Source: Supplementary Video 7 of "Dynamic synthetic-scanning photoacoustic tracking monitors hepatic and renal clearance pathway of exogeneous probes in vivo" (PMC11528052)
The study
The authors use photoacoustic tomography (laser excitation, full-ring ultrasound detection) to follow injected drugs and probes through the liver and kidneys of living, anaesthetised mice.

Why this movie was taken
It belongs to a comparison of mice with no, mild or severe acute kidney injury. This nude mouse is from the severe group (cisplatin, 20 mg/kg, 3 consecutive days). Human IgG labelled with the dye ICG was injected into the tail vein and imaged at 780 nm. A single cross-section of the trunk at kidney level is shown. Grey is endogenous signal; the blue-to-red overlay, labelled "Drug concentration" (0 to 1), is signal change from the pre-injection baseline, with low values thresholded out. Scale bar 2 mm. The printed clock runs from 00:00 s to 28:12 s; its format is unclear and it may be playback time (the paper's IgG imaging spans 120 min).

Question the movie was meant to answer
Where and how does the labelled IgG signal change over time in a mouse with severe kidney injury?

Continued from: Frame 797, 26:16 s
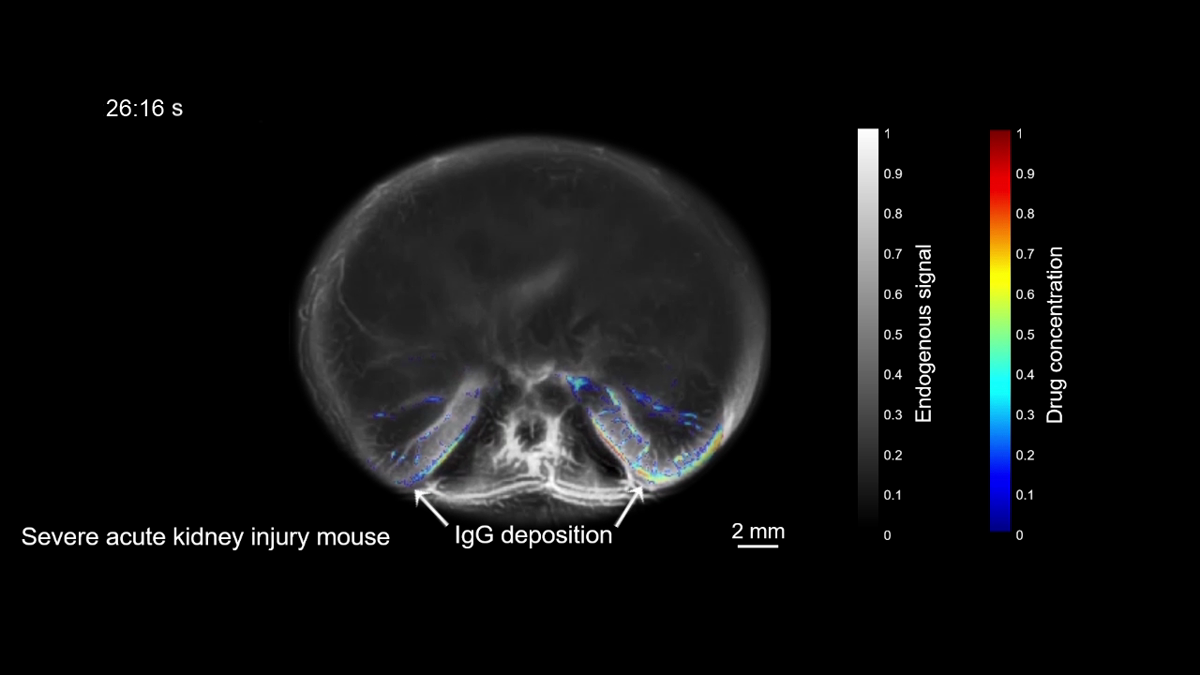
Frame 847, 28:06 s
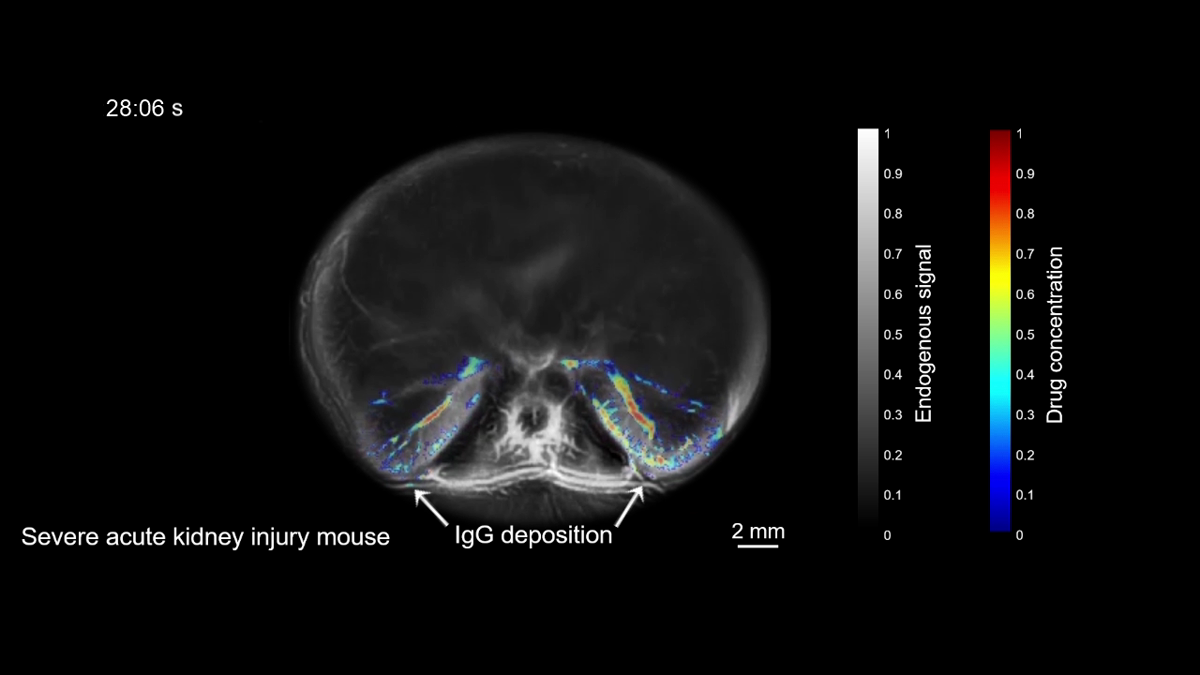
The stronger kidney ends this interval still holding cortical label, the weaker one holds little, and neither shows convincing onward transport. From 26:24 to 27:28, with the fine abdominal vessels in view, the stronger kidney's dorsal band stays near 0.4-0.6 and about half of its fullest rim remains above threshold, while streaks and specks fill more of its spine-facing cortex from 27:10. The weaker kidney keeps only about 15% of its rim; its lateral part fills slightly by 27:18 and thins again by 27:28. The stronger kidney's modest filling matches earlier reversible swings, so it may be weak label crossing threshold rather than new uptake.

By 28:06 another probable breath has blurred the abdominal vessels and restored inner-border lines near 0.8-0.9 and hilar tracing, again favouring displacement over medullary drainage. Dorsal patches and short radial streaks survive in both kidneys, though sparsely in the weaker.

Labelled blood, interstitial leak, or impaired filters with tubular trapping could each sustain the stronger kidney's signal, and uneven light could flatter it. This movie cannot separate them, nor attribute retention to injury without the comparison mice.

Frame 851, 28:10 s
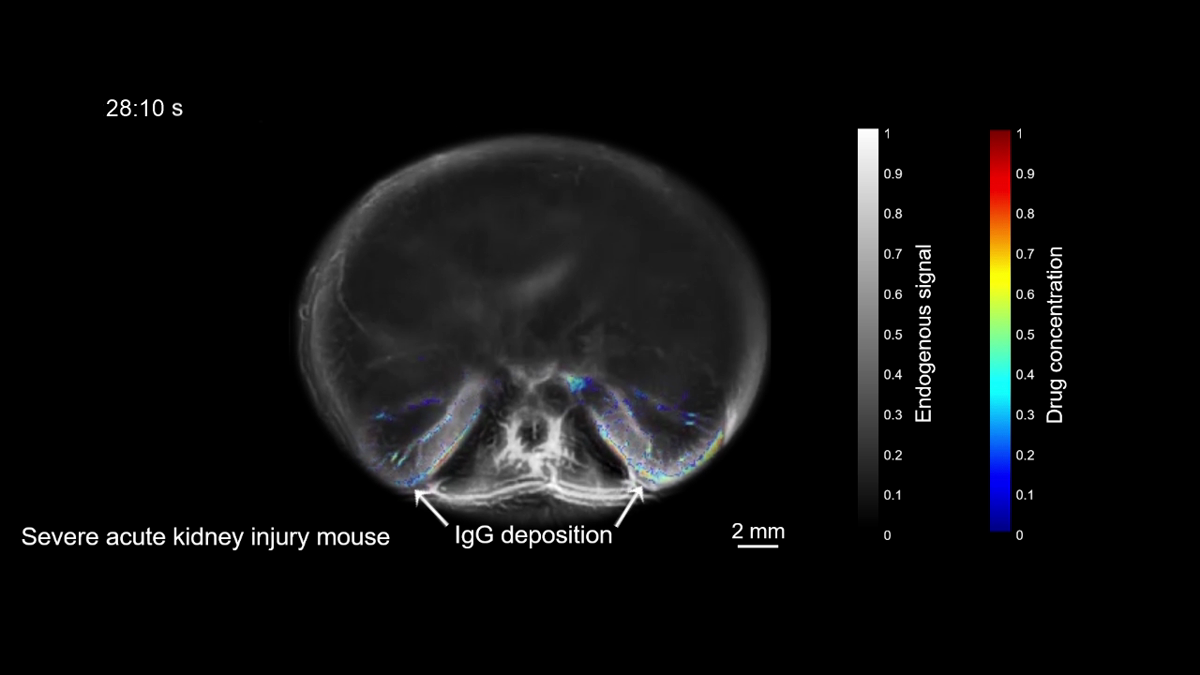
Both kidneys have moved toward the back within four video frames, probably as the breath reverses, and their label load most likely did not change. They travel about 0.6-0.8 mm, and the vertebra and back skin shift with them by about 0.7 mm. Inner-border lines fall from about 0.8-0.9 to mostly 0.1-0.4, the weaker kidney's hilar patch vanishes, and thin lines near 0.7-0.8 rise along the spine-facing outer border of both kidneys. This repeats the 26:16 swap, so neither medullary drainage nor subcapsular leakage is needed to explain it.

The comb of short radial streaks in the stronger kidney's spine-facing cortex also disappears, so streaks seen in one position are weak evidence of retention. The dorsal and lateral cortex still carries label in the stronger kidney, near 0.3-0.6, and sparsely in the weaker. That supports late cortical retention, mainly in one kidney, whether in tubules, interstitium or labelled blood, but gives no reliable measure of its amount.

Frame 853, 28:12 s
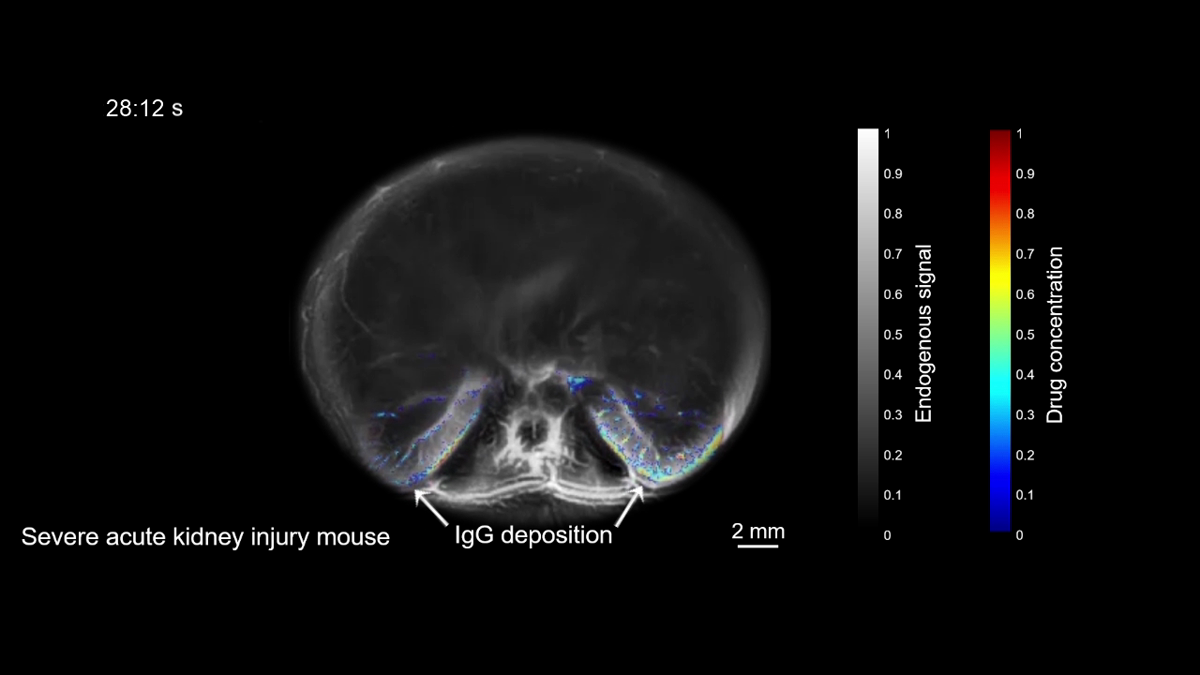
Both kidneys have probably settled back toward their resting level as the breath finishes, and the cortical label ends the movie essentially unchanged over this step. Within two video frames, fine abdominal vessels reappear while spine and kidneys shift by only about 0.1 mm. In the stronger kidney, the line along the spine-facing outer border softens from about 0.7-0.8 to 0.5-0.6, while specks and short streaks, mostly about 0.1-0.5, refill the cortex behind it. Label cannot cross the cortex that fast, so the stippling probably marks weak label or misaligned cortical texture rather than new uptake. The comb's disappearance at 28:10 therefore shows only that the pattern depends on position.

The stronger kidney's dorsal and lateral rim holds near 0.4-0.6, while the weaker kidney's stays sparse. The movie's firmest result is that both cortices filled and then diverged: one lost most of its overlay, the other kept roughly half of its fullest rim. Labelled blood, interstitial leak and tubular trapping after abnormal filtration all remain possible, and neither onward drainage nor a link to injury is shown here.

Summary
Kidneys normally keep most IgG in plasma, and proximal tubules retrieve the little that is filtered. Cisplatin is known to injure those tubules, and in mice it also slows peritubular filling (PMC12128961). In this mouse no overlay is drawn at first, even during a breath at 01:12, so the blank start is not a measured zero. By 03:18 probable label occupied a great vessel ventral to the spine, and from 06:06 both cortices filled, with a continuous rim by 07:06. At 08:16 the rims jumped and the vessel overlay vanished in one step while the vessel beneath stayed bright, so the overlay was probably redrawn. After that the kidneys diverged: between breaths, the share of the fullest rim above threshold fell from about 94% to 15% in one kidney, but from 93% to about 50% by 14:14-15:08 in the other, then stayed level. Every 1.2-1.8 s the spine, back and kidneys shifted together by about 0.4-0.8 mm, probably with breathing; inner-border, outer-border and hilar lines came and went with those shifts. That rhythm fits deep anaesthesia (PMC10769950), so the clock is probably close to real time and the cortex probably filled within seconds. Labelled blood is then the simplest explanation of the early rim.

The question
The movie answers this partly. It shows where and in what order signal changes: a great vessel first (03:18), then the cortex of both kidneys (07:06), then slow loss from one kidney and persistence in the dorsal and lateral cortex of the other to 28:12. It does not show how. Background subtraction cannot separate blood from interstitial leak or filtered and reabsorbed label, nor intact IgG from dye-bearing fragments. Inner-border lines do not establish medullary transport; in one kidney a similar line appeared at 03:06, before lasting cortical label. No drainage into the renal pelvis is evident, though weak signal could be missed. In the same study's uninjured mouse, one kidney's cortex also fills by about 07:12 and is nearly empty by about 14:00, so early cortical filling is not a mark of injury. Slower loss here might be, but scaling and light differ between movies.

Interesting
First, the two kidneys start alike and then diverge (08:28, 16:16, 28:04). Injury or perfusion may differ between them, but the flank beside the stronger kidney also brightens by about half while the other flank barely does, so light delivery or body shape could explain it. Confidence is high in the divergence and low in its cause. Imaging several levels gated to breathing, normalised to local endogenous signal, then measuring IgG and KIM-1 in each kidney, would test this.

Second, short radial streaks recur in the cortex (11:16 and later). They may be radial vessels with leak beside them, or labelled tubules. Confidence is moderate that they follow real structures, since they change with position and with overall brightness. Sections co-stained for human IgG, CD31 and megalin would place them.

Third, cortical label falls within what may be seconds in one kidney, although IgG stays in plasma for days. A passing bolus that then mixes through the blood would do this without any clearance. Confidence is moderate, because the redrawn overlay and drifting brightness prevent a true time course. Unthresholded signal from vessel and cortex on one scale, with serial plasma and urine assays for dye and intact IgG and a free-ICG control, would distinguish mixing from leak or filtration.

